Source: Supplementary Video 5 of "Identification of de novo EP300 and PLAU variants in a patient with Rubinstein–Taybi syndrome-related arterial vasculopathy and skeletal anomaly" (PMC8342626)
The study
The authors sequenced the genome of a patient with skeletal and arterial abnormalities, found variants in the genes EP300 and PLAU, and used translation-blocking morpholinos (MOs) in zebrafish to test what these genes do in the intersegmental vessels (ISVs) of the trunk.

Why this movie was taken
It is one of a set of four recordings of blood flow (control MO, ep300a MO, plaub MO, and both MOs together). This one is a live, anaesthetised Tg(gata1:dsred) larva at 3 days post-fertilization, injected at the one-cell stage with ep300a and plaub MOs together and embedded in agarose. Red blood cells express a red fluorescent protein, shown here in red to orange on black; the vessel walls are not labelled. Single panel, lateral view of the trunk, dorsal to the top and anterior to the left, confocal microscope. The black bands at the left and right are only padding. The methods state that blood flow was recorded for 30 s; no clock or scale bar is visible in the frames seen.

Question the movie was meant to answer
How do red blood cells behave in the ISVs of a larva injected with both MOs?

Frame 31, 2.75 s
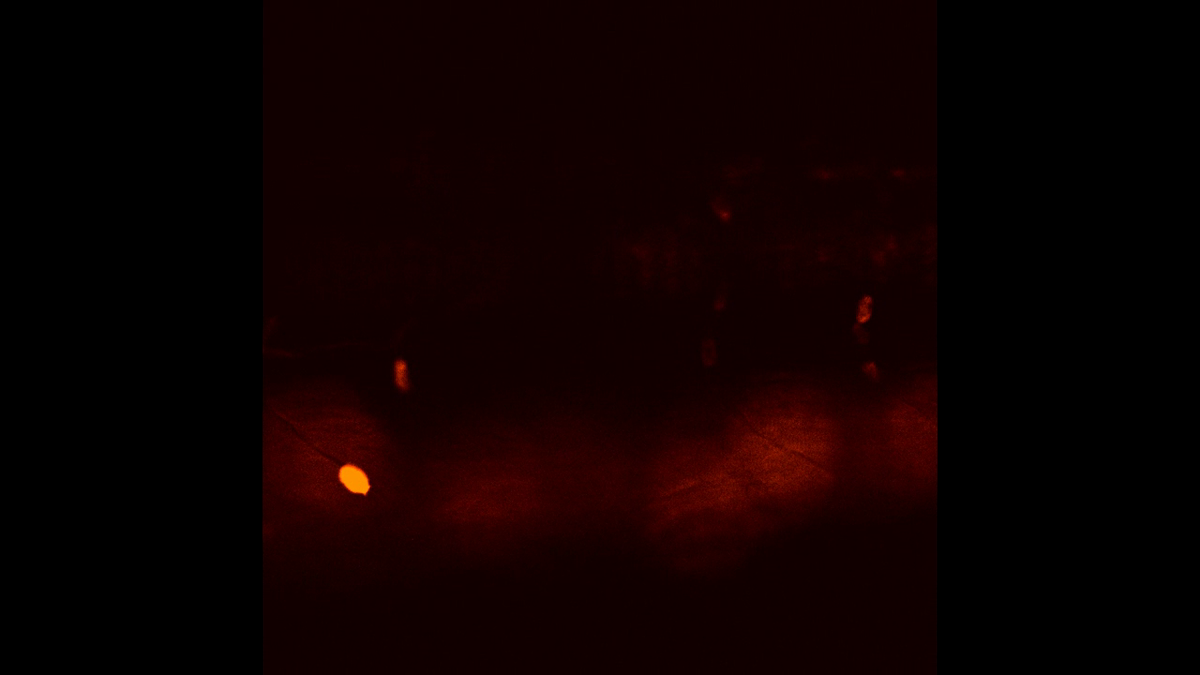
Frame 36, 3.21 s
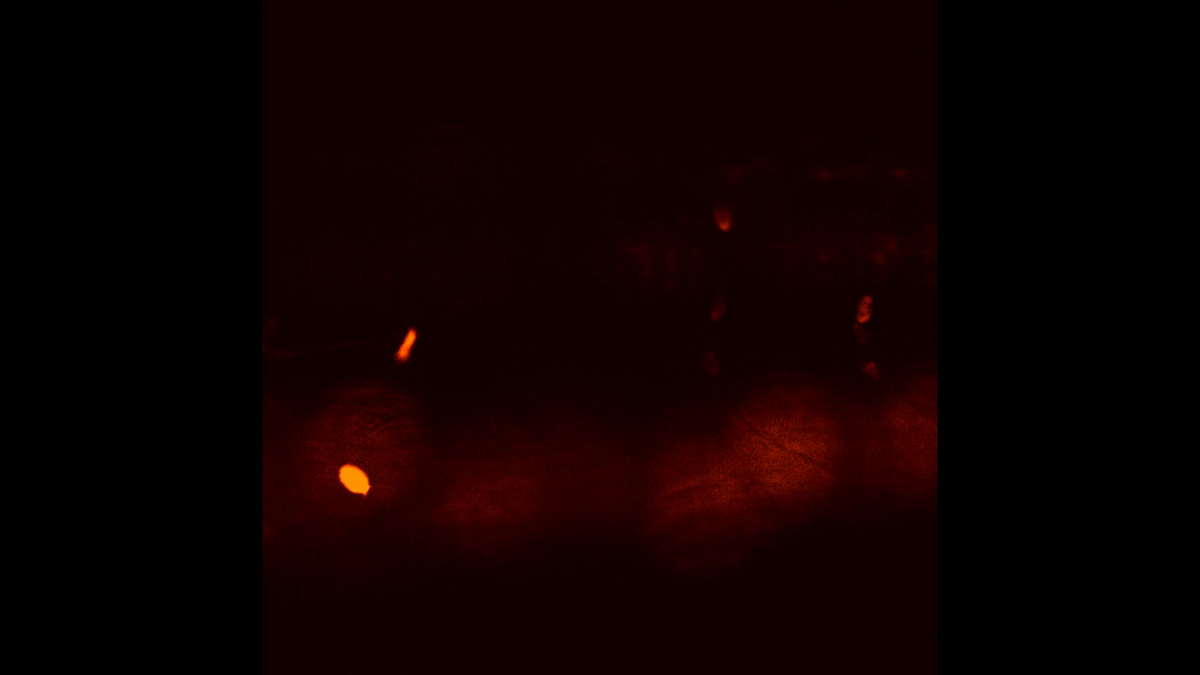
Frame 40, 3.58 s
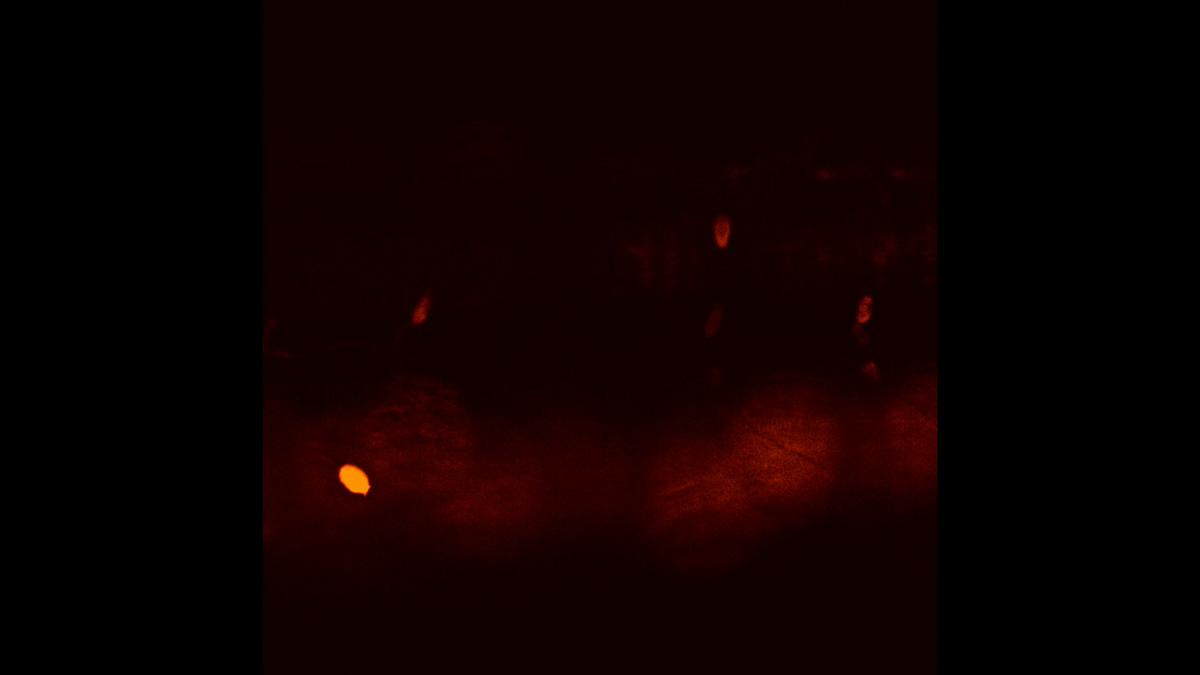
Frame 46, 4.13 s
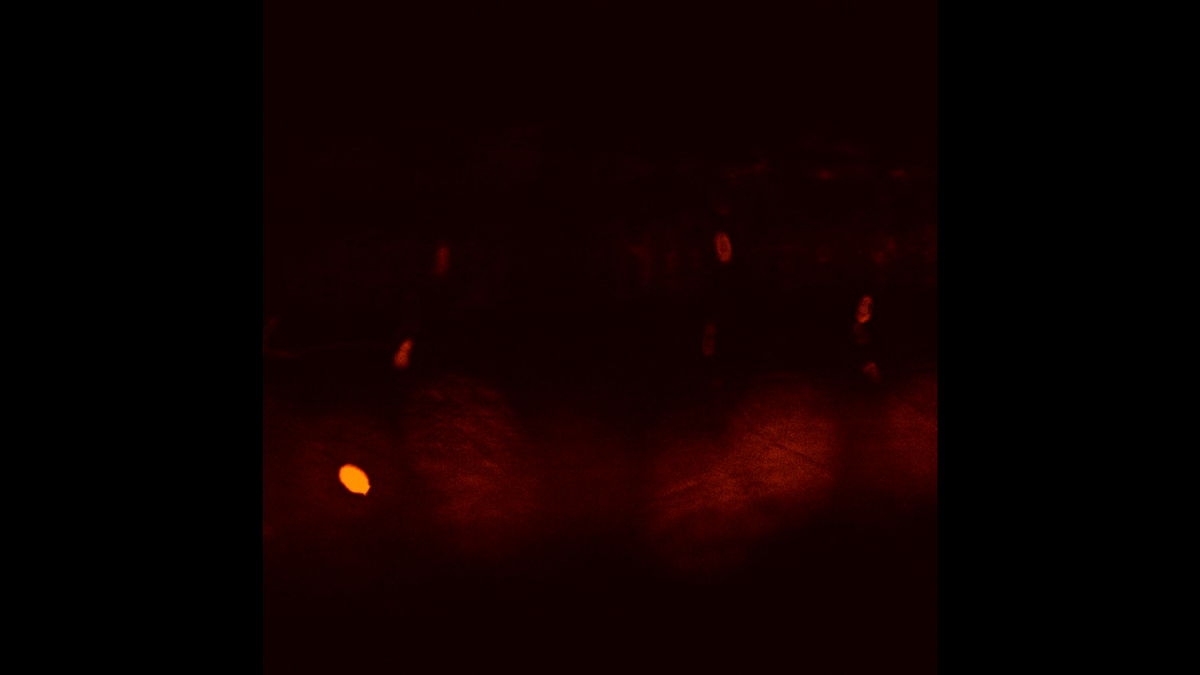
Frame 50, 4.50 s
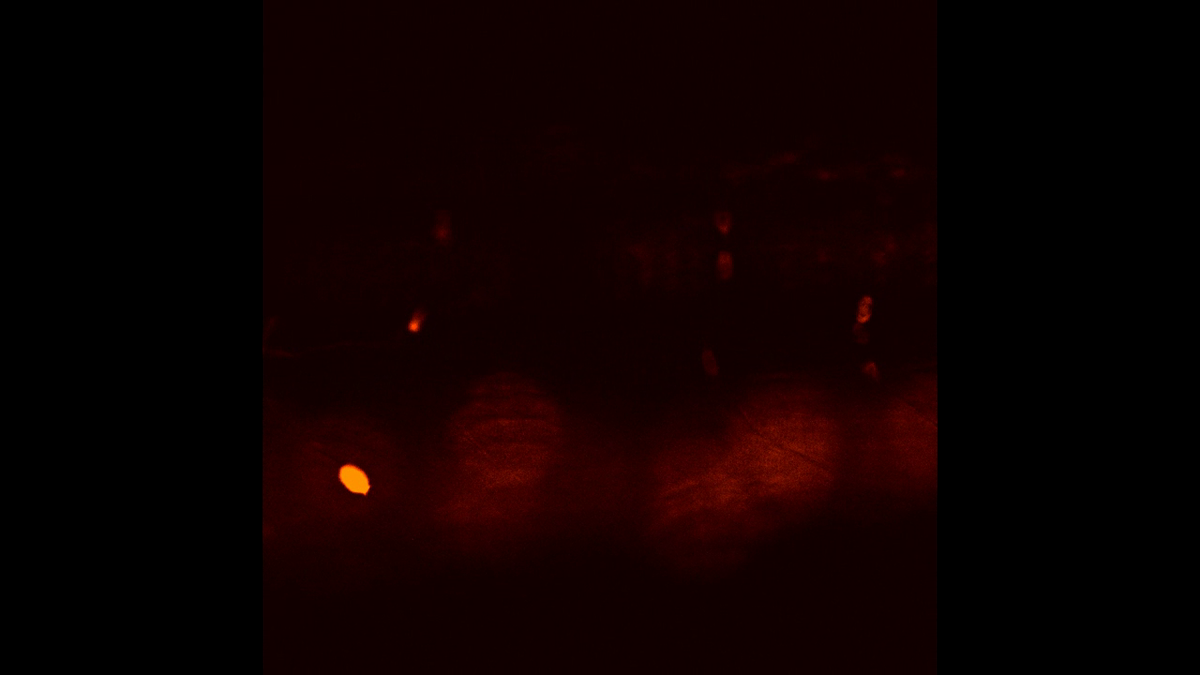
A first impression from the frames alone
Axial transport looks very slow and sparse, so the ISV phenotype may partly be systemic. Seen: the first clear defocused body needs about 7 s (about 2.5-9.4 s) to cross the field, at roughly two to four red-cell lengths per second. It slows near 5-6 s. Later bodies move at about five to six. Only about three distinct bodies are recognised in 30 s. Established: aortic blood at 3 dpf normally moves much faster than ISV blood and in a dense stream. Inference: if these bodies are aortic erythrocytes, the larva has very weak axial flow or few circulating cells. ISVs could then be sparse and slow without being the primary lesion. The bodies may instead lie in another vessel, and most axial blood may be outside the optical section.

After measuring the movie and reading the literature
Main-vessel blood flow also drops, not only branches
In the one zebrafish larva filmed after both gene-blocking injections, red blood cells crawl along the main trunk vessel as well as in the side branches, so poor overall circulation may explain part of the side-branch slowing, although one side branch also stopped while the main vessel kept flowing.

The paper reads its four blood-flow movies as evidence that loss of ep300a and plaub blocks the small intersegmental vessels (ISVs). The first reader noticed that cells in the main trunk vessel of the double morphant also seem to crawl. What cannot be settled comes first: there is one larva per group, and heart rate, stroke volume and haematocrit are not recoverable, so the cause of any axial slowing is untested. Several measurements also argue against a purely central explanation.

The slow axial transport is real. Two of two trackable defocused bodies move tailward, at 94 and 174 px/s, the first slowing to about 28-50 px/s between 5 and 6 s. Whole-band correlation gives 98, 208 and 201 px/s in successive 10 s blocks, above the shifted-data null, though shorter windows are marginal and one of four falls below null. The count of three is too low: about seven streaks are clear and others faint.

The same measurement finds fast flow in the control larva, about 740-925 px/s, then 320-340 in ep300a and 225-235 in plaub. All four larvae fall in one order, and ISV speeds fall in the same order (13 ISVs). That pattern is expected if weak central circulation feeds all vessels. Calling the discs aortic erythrocytes is inference, from direction, position under the ISV bases and matching bands in the other larvae.

Against this, the anterior ISV of the double morphant stood below 5 px/s for 10.6 s, in 1 of 2 perfused ISVs, while no such run exceeded 0.4 s in any of 11 ISVs in the other movies. During that stall an axial body passed at 174 px/s. ISV and axial speed fluctuated together in only 1 of 4 comparisons. Ventralward ISV speed fell faster than axial speed, from about half of it in the control to a quarter or less. I withdraw the idea that the ISV/axial ratio is constant. Local hold-up is therefore present as well, and may be the larger part.

The paper plots ISV flow activity only (Fig. 7E), and I found no axial speed or heart rate in its text. Its Fig. 7B-D shows the discs unmarked. Low systemic flow modifying trunk-vessel phenotypes is known, nearest in Svep1 morphants (PMC8977097), and aortic velocimetry existed (PMC1955438). What remains new is only that this known confound is visible in these movies and was not reported. The decisive test is aortic velocity, cell flux and heart rate in the same larvae of all four groups, with ISV flow normalised to the aorta.

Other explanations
1) Local ISV obstruction is the main cause and the axial slowing is separate or secondary. For: 10.6 s stall in 1 of 2 perfused ISVs vs 0 of 11 elsewhere; falling ventralward ratio; weak time coupling; ISV malformation in Fig. 6. Against: axial speed falls in 3 of 3 morphants, and the aorta drains in parallel to the ISVs, so ISV closure alone should not slow it (inference). 0.25 as main cause.
2) Discs lie outside the aorta, or most axial blood is unseen. For: strongly defocused. Against: out-of-focus cells are visible, and ep300a and plaub larvae show dense discs in the same position. 0.08.
3) Anaesthetic, mounting, MO toxicity or developmental delay in one larva. For: tricaine lowers flow (PMC8977097); n=1. Against: order matches the paper's group ISV activity. Not excluded; 0.3 as a contributor.
4) Playback artefact. 300 unique frames per movie; Fig. 7 stamps match real time. 0.02.
5) Few circulating cells rather than slow plasma. Both are seen for cells; plasma is unlabelled and untested.

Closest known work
Nearest: PMC8977097 (opened, passages): mean blood flow speed 679 um/s in control vs 521 um/s in svep1 morphants under tricaine; reduced systemic flow modifies ISV/DLAV phenotypes. Same: a morphant trunk-vessel phenotype alongside lower blood speed. Differs: other gene, 30-48 hpf, flow measured deliberately. PMC10721208 (opened, passages): RBC flux into ISVs falls with ISV narrowing in Marcksl1 KO, with heart rate compared; models the local rival. PMC1955438 (opened, passages): aortic laser-scanning velocimetry, control peak 0.076 cm/s. PMC7603692 (opened, passages): Ep300 duplicates, nothing on circulation in the passages returned. PMC8342626 (source, opened): ISV flow only. Left as new: only that this known confound is present in the ep300a/plaub movies. No hit in 10 searches reported axial flow in these morphants.

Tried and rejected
Counting only obvious discs (misses faint streaks). Heart rate from axial pulsation: peaks near 1.8 Hz (ep300a) and 2.2 Hz (plaub), mostly below 1 Hz in the double MO with a minor 2.0-2.15 Hz peak, control not measured, so no claim. ISV-axial time coupling as proof: 1 of 4. A constant ISV/axial ratio across genotypes: withdrawn, since it holds only for dorsalward ISVs while cells move (1-2 per larva). Gradient-based time-mean speed across movies: it underestimates fast flow (17-30 px/s in the control, against 340 or more by correlation), so used only for stalls and slow vessels. The two posterior bodies in the double MO are static (centroid sd 0.1-0.6 px), but stalled cells and autofluorescence are not distinguishable; same for the fixed axial patches. Control axial speed is noisy and span-dependent, used as order of magnitude.

